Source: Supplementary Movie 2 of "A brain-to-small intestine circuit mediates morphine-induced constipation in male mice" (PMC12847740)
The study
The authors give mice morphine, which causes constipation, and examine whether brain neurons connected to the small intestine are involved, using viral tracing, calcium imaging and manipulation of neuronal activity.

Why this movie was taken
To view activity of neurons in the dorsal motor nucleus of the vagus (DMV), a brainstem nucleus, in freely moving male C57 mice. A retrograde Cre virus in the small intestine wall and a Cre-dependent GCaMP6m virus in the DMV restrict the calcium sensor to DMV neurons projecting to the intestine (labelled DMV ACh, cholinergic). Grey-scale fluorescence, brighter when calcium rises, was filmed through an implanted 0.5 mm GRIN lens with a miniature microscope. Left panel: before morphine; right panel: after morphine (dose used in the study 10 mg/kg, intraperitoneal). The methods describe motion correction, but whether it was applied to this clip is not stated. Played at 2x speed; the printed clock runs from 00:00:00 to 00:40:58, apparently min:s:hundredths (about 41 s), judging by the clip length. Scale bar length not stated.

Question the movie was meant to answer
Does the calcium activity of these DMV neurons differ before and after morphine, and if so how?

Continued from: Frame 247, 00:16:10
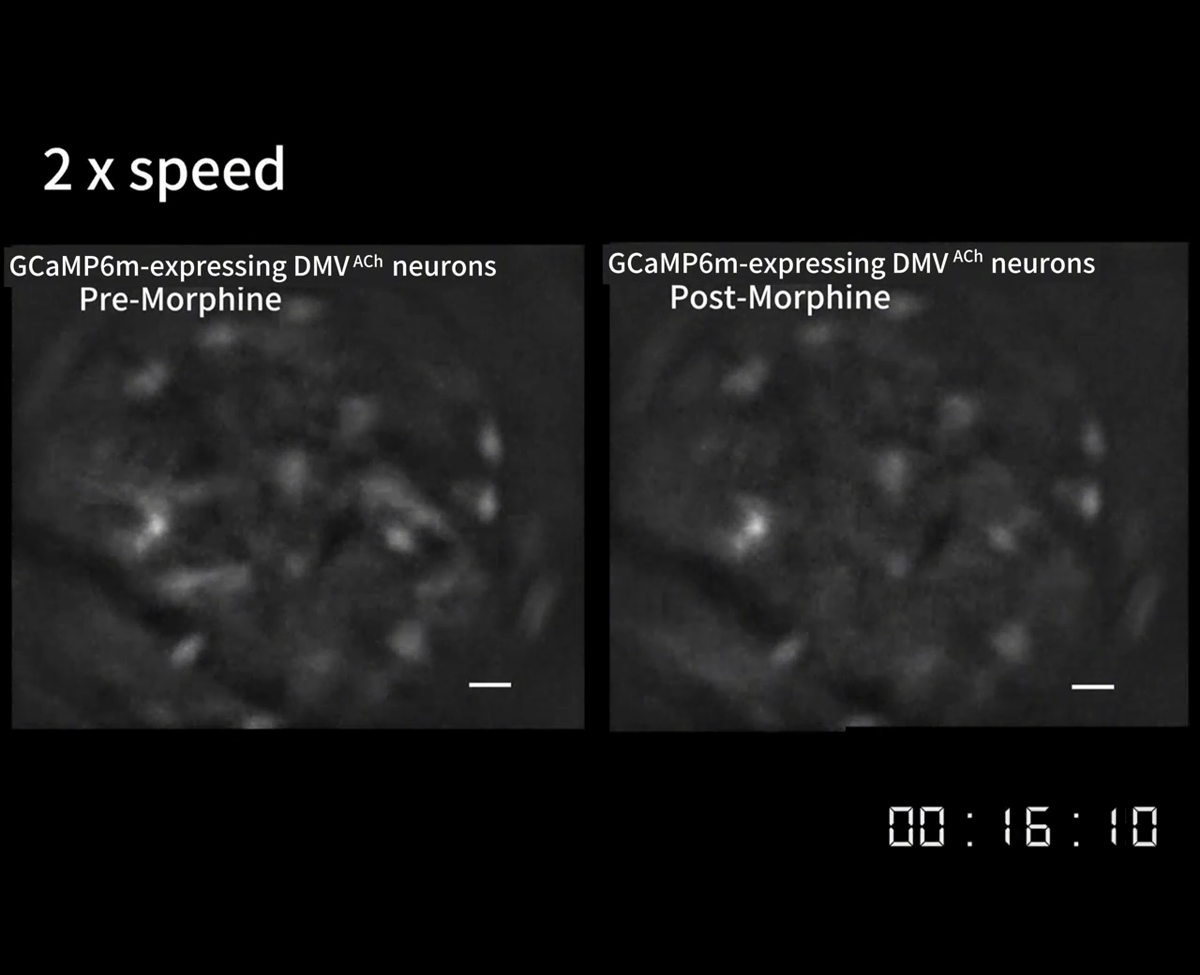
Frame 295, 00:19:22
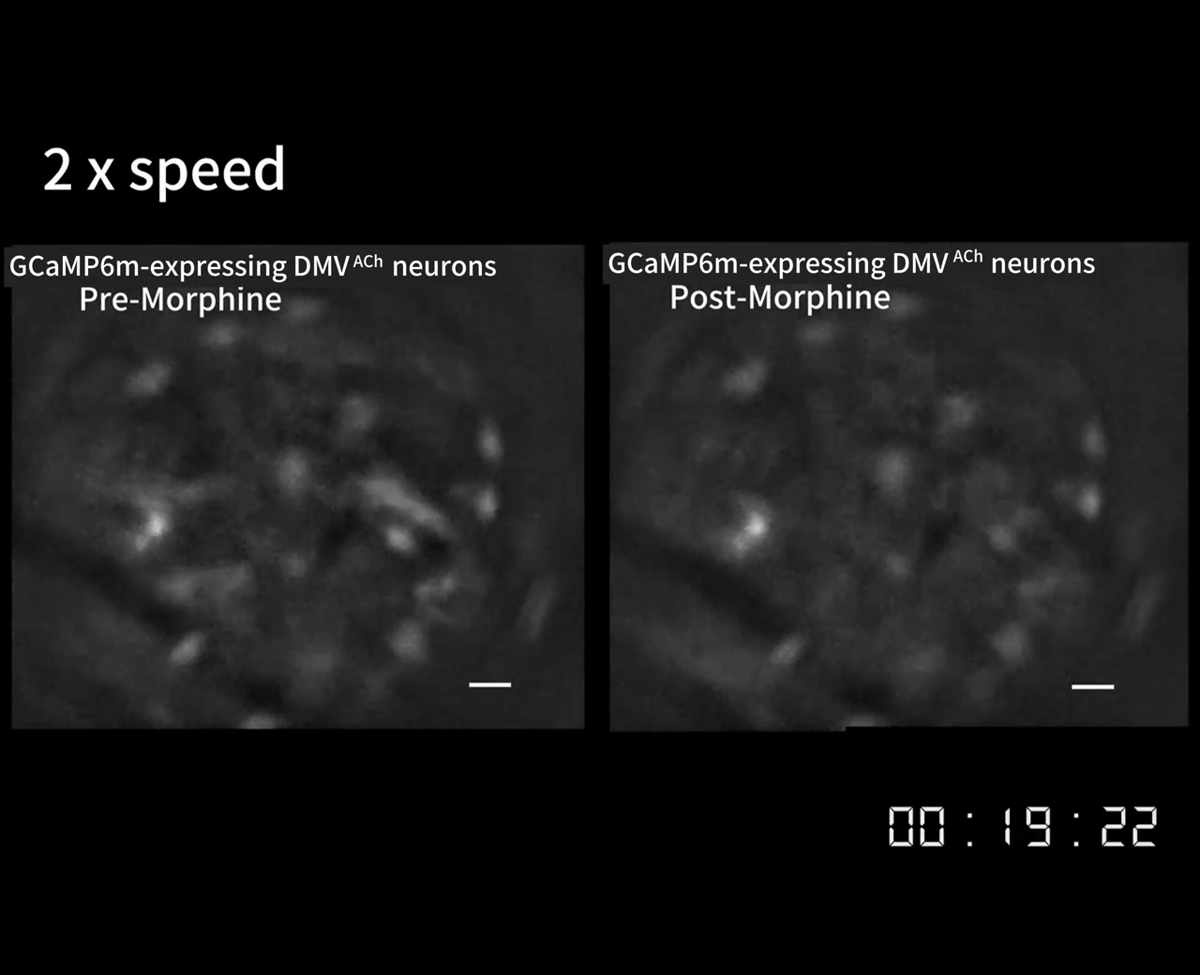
Before morphine, a second vagal motor neuron, or a process near it, keeps raising its calcium beside the lower right cluster. Its signal, already above rest when the interval opens, climbs in steps and forms a clear curved profile by about 18.2 s, peaking near 18.7 s, while the neighbouring cell bodies hold steady. This seems to be the counterpart of the cell that faded early after morphine, which supports reading that prominence as a passing state rather than a drug effect.

The elongated neuron, or overlapping pair, climbs until about 17.4 s and stays bright with a dip near 18.7 s, so repeated firing probably keeps refilling its calcium. The streak below the brightest neuron stays bright too, and the upper-field band flashes on within about 0.3 s near 19.1 s and begins to fade.

After morphine, the curved cell's own counterpart begins a clear rise at about 18.5 s, so it can still be driven on the drug. The small bright cell, however, has now lost nearly half of its contrast since about 9 s, perhaps a slow fall from tonic firing, though local depth could contribute. More sites are rising before the drug, but the drug side is not silent.

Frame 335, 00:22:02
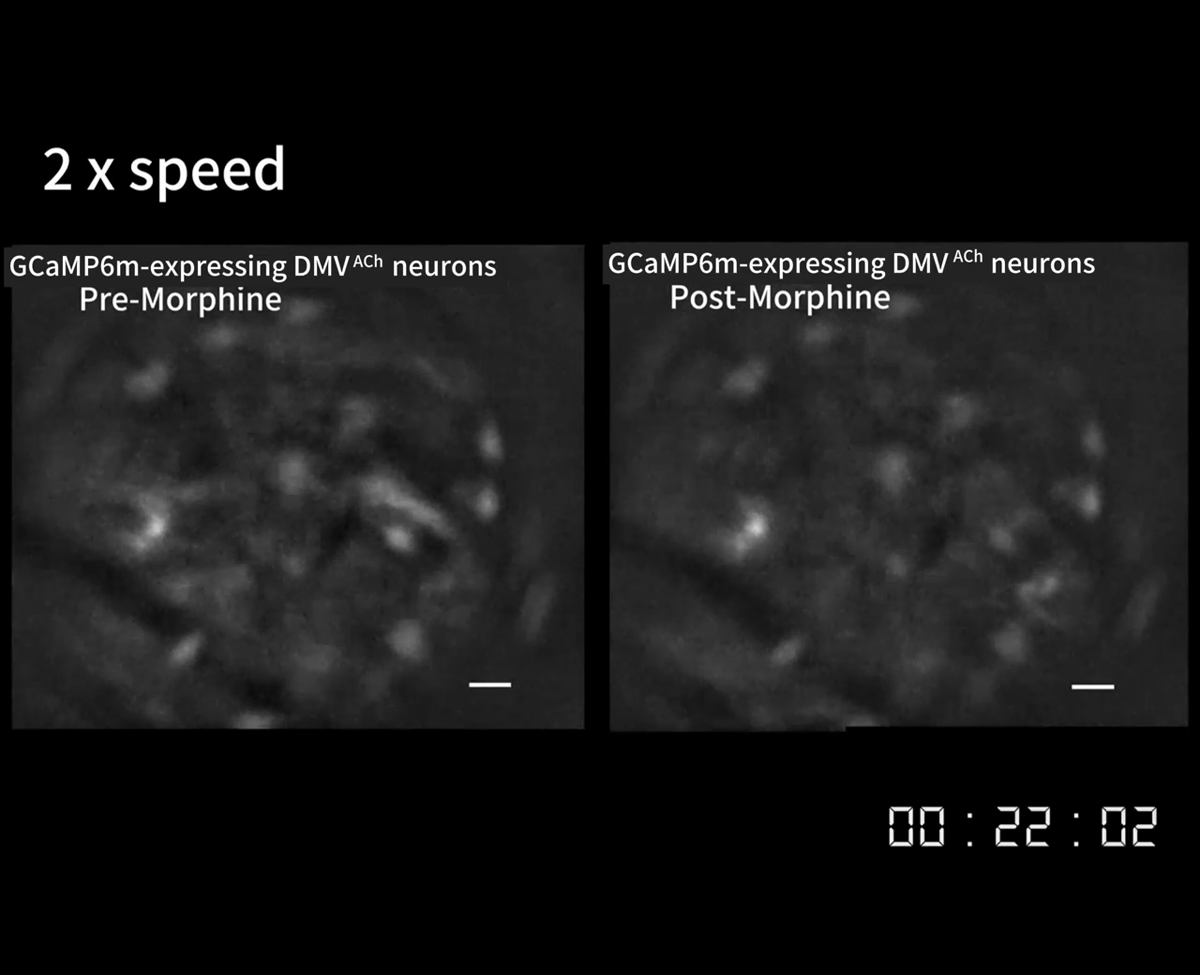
After morphine, the vagal motor neuron beside the lower right cluster continues its calcium rise, climbing from the faint patch seen at 19.2 s to a plateau by about 21.3 s, with a clear curved profile, while nearby cell bodies hold steady. This is the cell that faded at the start, so it probably fires intermittently, and morphine has clearly not silenced it.

Before morphine, its counterpart does the opposite: the curved profile lasts to about 20.7 s, weakens by 21.1 s and is mostly diffuse by 21.9 s, as expected when firing stops and calcium is cleared. The elongated neuron, or overlapping pair, dips near 20.7 s and then recovers, consistent with renewed firing, though depth change remains possible. The upper-field band flashes on again near 19.9, 20.8 and 21.2 s, each time rising within about 0.3 s and then sinking more slowly. That shape fits repeated transients in one process better than drifting focus.

With the curved cell active in both recordings, my lean toward quieter activity after the drug now rests mainly on the elongated profile, the dimmed small bright cell and the process-like streaks.

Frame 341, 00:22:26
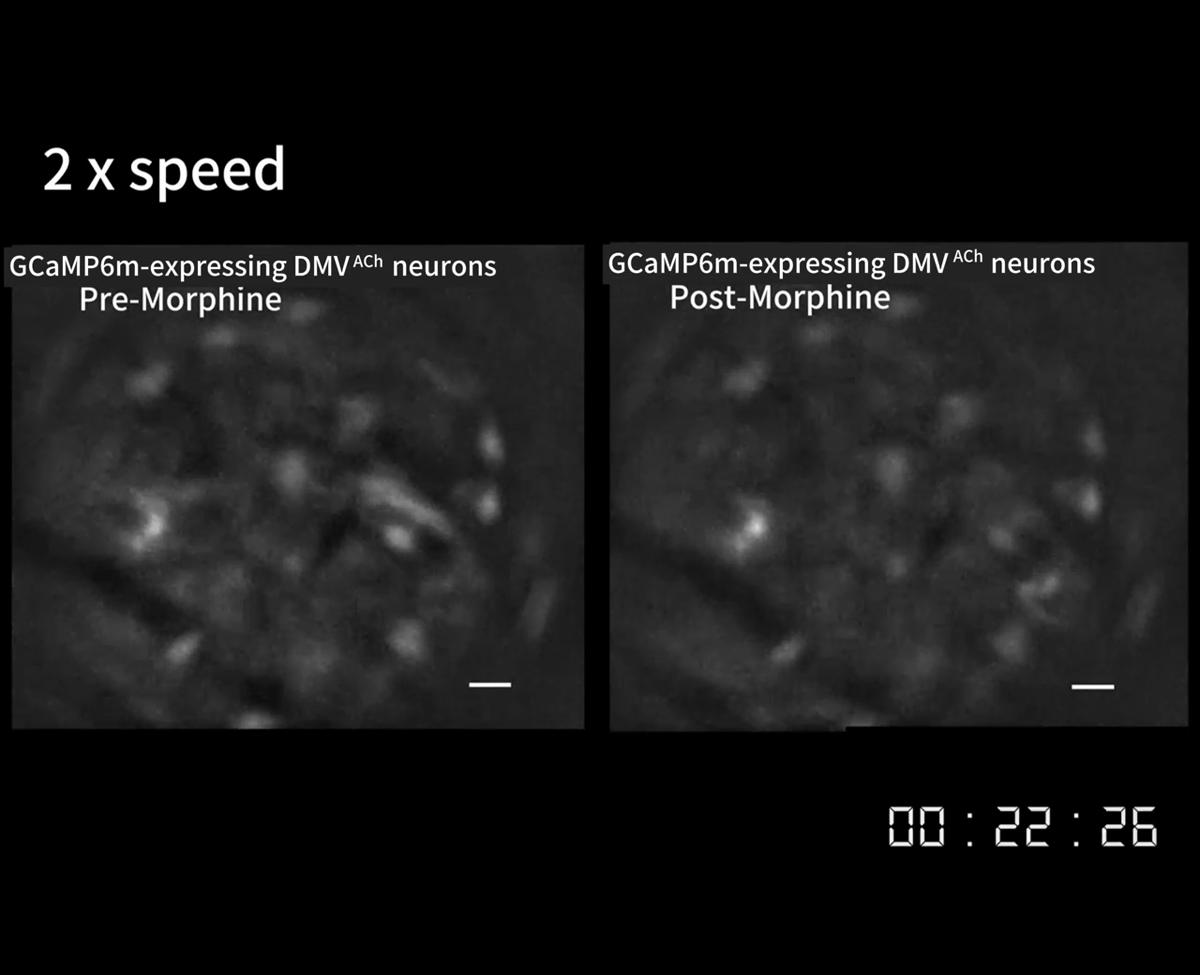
Most of these vagal motor neurons hold their calcium level over this 0.4 s of clock time, in both recordings. After morphine, the neuron beside the lower right cluster keeps its newly risen, curved profile without obvious further gain or decay. That fits firing that still continues, but GCaMP6m releases calcium slowly enough that a burst which had just ended could look the same.

Before morphine, the elongated neuron, or overlapping pair, also stays bright, while the diffuse signal between the brightest neuron and the vessel-like band weakens by about 22.3 s, and a faint band in the upper field shrinks to a short streak. Calcium may be clearing from out-of-focus processes there while nearby cell bodies stay steady, but such weak, diffuse losses could equally come from a slight depth change or image processing. The interval is too short and quiet to alter the comparison: both recordings contain an active neuron, though not the same one.

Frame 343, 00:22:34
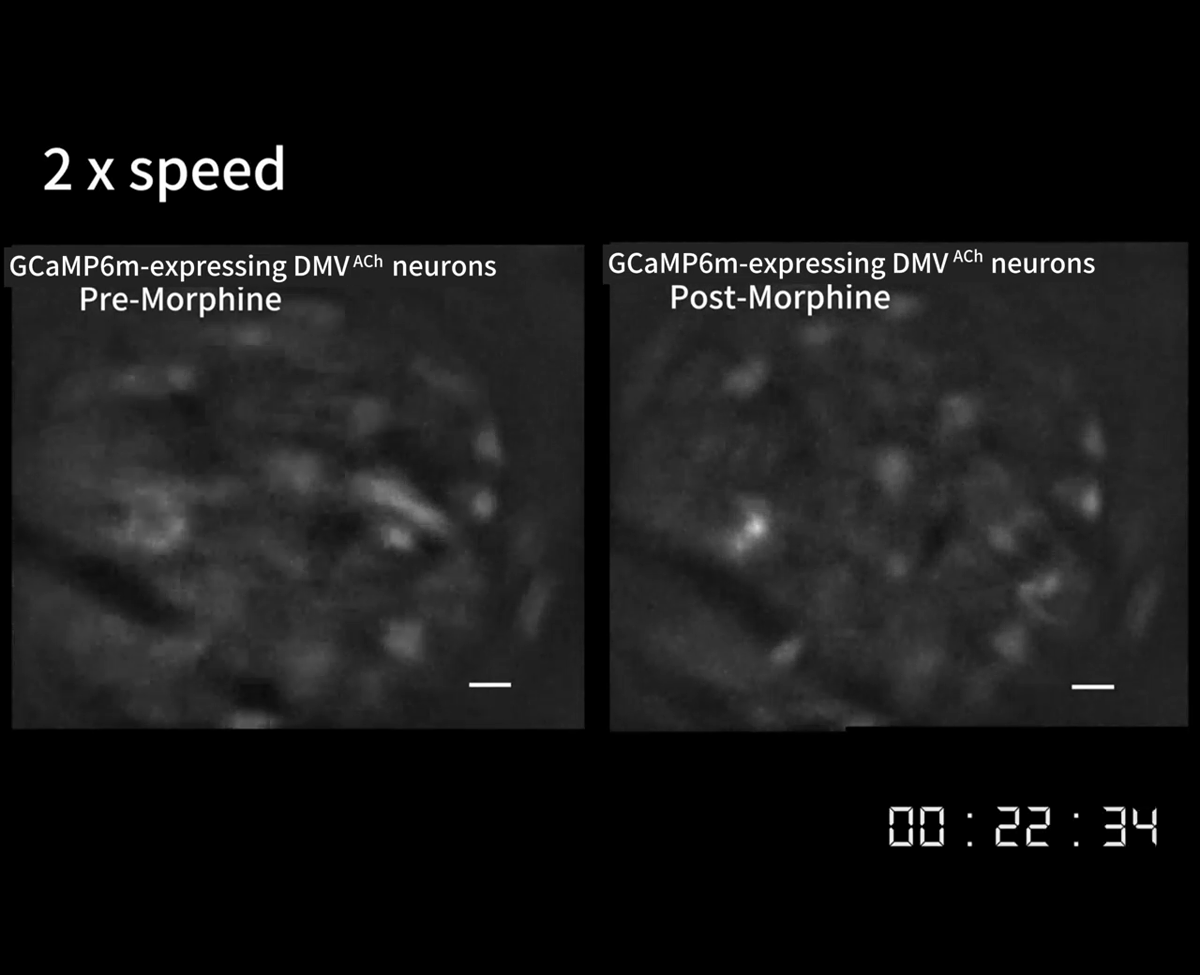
Before morphine, the brainstem tissue probably shifts relative to the implanted lens; this does not look like a change in vagal motor neuron firing. Within about 0.13 s of clock time, the brightest neuron loses about a third of its brightness and goes from a sharp crescent to a dim, ring-like outline, the small cell at the lower end of the vessel-like band disappears into the background, and the upper-left cell smears sideways. GCaMP6m generally releases calcium too slowly for several cells to lose this much signal so quickly, and calcium clearance would not reshape them. A head movement, swallow or breath could displace the tissue, though none is visible. The ring could be a different plane through the cell, with its sensor-poor nucleus darker, or simply defocus.

The elongated neuron and its small neighbour change less, which suggests tilt or uneven displacement. After morphine, the field stays steady. Compact cells suffer most, whereas the earlier process-like streaks neither reappear nor strengthen much, apart from a slight gain beside the brightest neuron. A shift of this kind therefore does not readily explain those streaks, although slower depth changes could still contribute.

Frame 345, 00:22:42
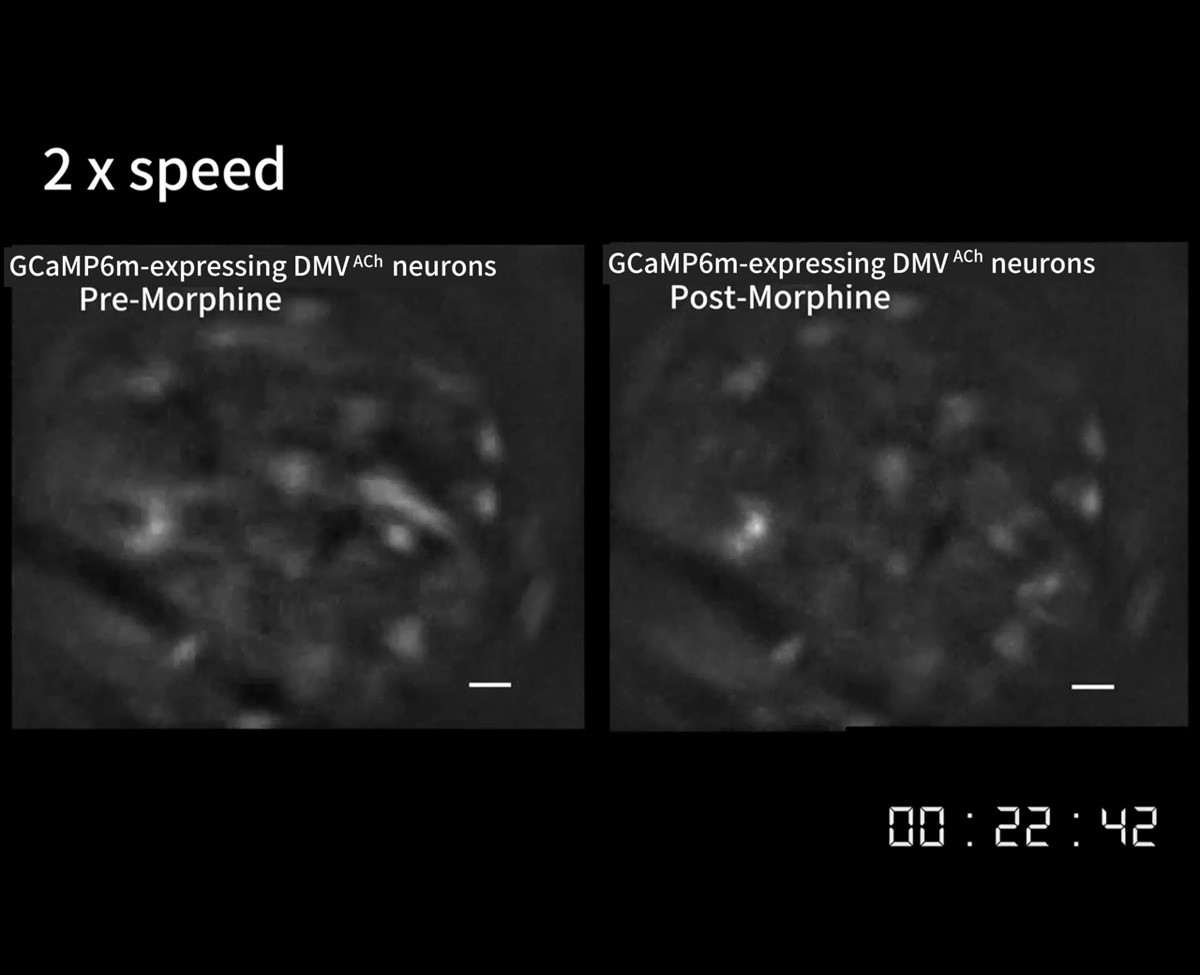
Before morphine, the brainstem tissue springs most of the way back to its earlier position under the lens, which supports reading the last change as movement rather than firing. Within about 0.13 s of clock time, the brightest vagal motor neuron regains its crescent and the small cell at the lower end of the vessel-like band reappears, while the upper-left cell recovers brightness but is still smeared. Calcium entry could brighten cells this fast, but it would not restore several shapes together just after they were lost. A brief head or neck movement, swallow or breath remains a guess at the cause.

The elongated neuron, or overlapping pair, stays bright through both the displacement and the return, gaining slightly. Its signal therefore seems less sensitive to this particular shift, modestly strengthening the case that its slower rises and falls reflect calcium.

After morphine, the field stays steady, including the active neuron beside the lower right cluster, so the drug comparison is unchanged.

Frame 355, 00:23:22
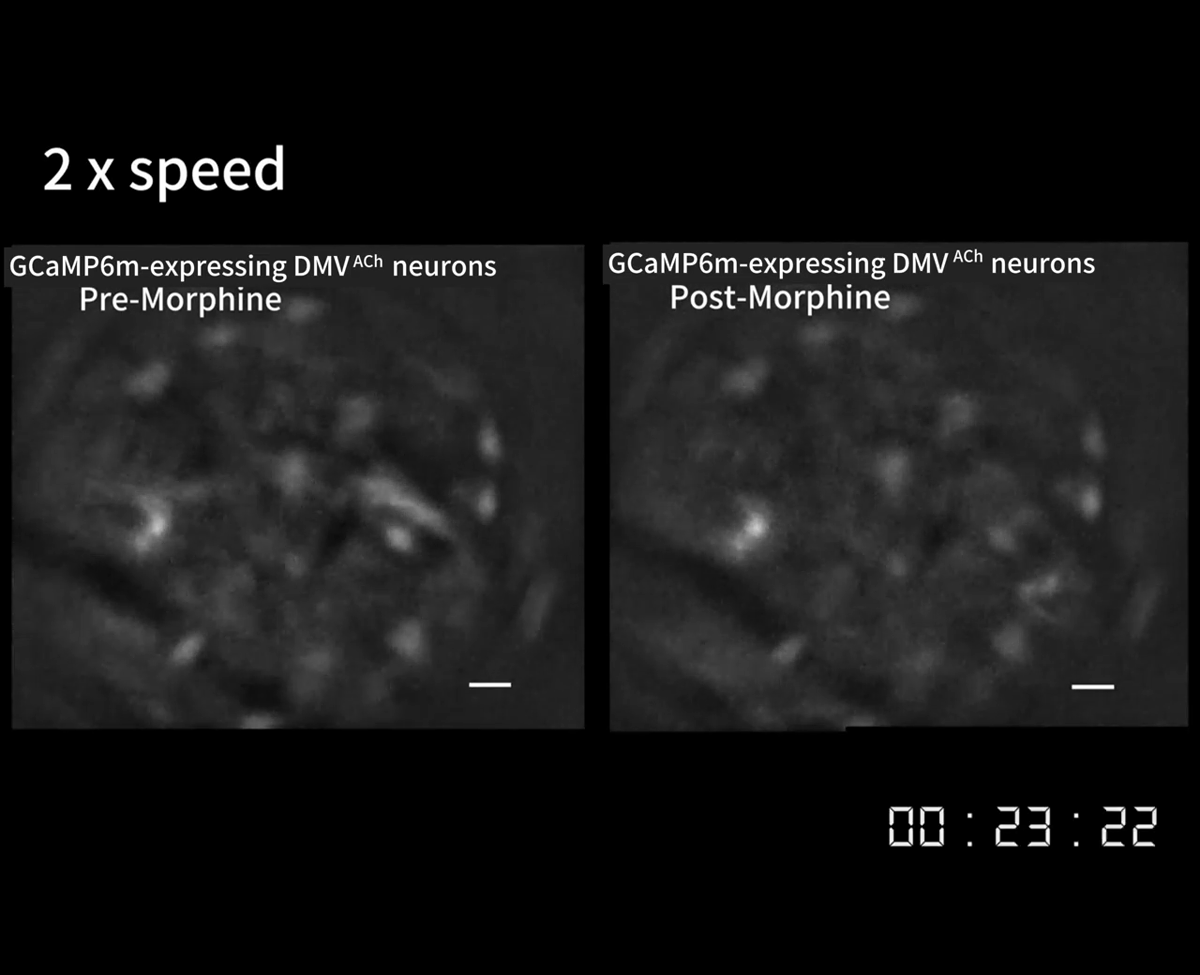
Before morphine, the brainstem tissue finishes settling under the lens, and the vagal motor neurons then hold nearly steady calcium. Within about 0.13 s of clock time, the cell at the lower end of the vessel-like band and the upper-left cell become compact again, and the smear beside the cells near the upper edge disappears. These shapes then stay put, as expected when displaced tissue comes to rest. The upper-field band behaves differently: it had been sinking before the shift and keeps sinking smoothly after it, so its fade still fits calcium clearance rather than movement.

The brightest neuron keeps its crescent and the thin process-like streak toward the central cells. That streak therefore outlasts the movement and may be a real neurite, though its persistence does not show firing. The elongated neuron, or overlapping pair, also stays bright, consistent with continued firing or slow GCaMP6m decay.

After morphine, the neuron beside the lower right cluster keeps its curved profile, so it has not yet returned to rest.

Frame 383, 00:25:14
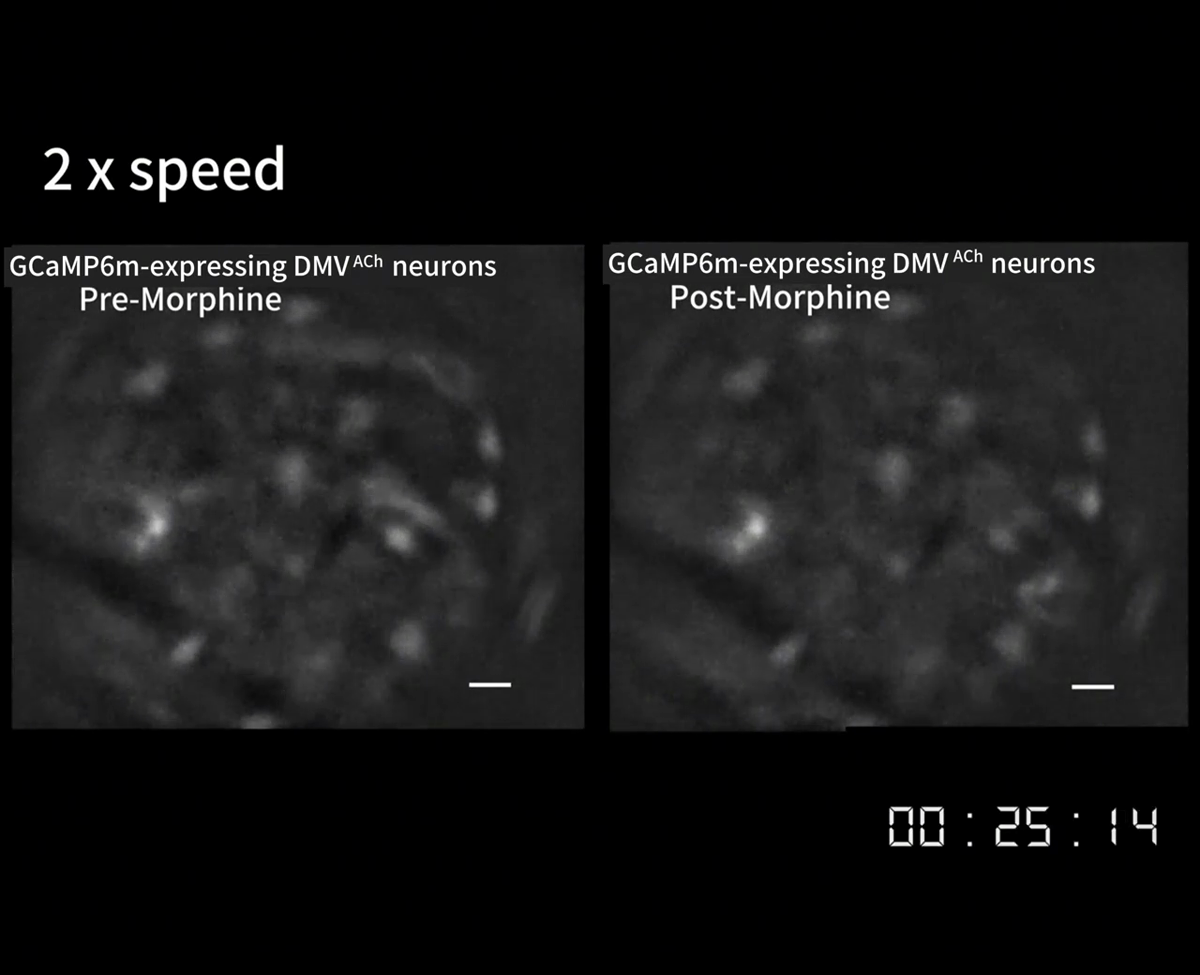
Before morphine, calcium probably rises again in the long process crossing the upper field, while the elongated vagal motor neuron, or overlapping pair, begins to return toward rest. The process is barely visible at first, switches on within about 0.13 s as a curved band at about 23.8 s, and persists to 25.2 s, ending in a hook near the cells at the field's edge. It lies where the band flashed on before the displacement. Nearby cell bodies stay compact and steady, so a second brief displacement does not explain it. A dendrite or axon bundle could carry this signal, but no parent cell is visible, and a local depth change remains possible. Because the band no longer decays between rises, repeated firing probably holds it up.

The elongated profile stays bright until about 24.8 s, then dims, as expected when firing slows and calcium is cleared. The process-like streak beside the brightest neuron also weakens slightly late.

After morphine, the neuron beside the lower right cluster keeps its curved profile, and no matching band appears.

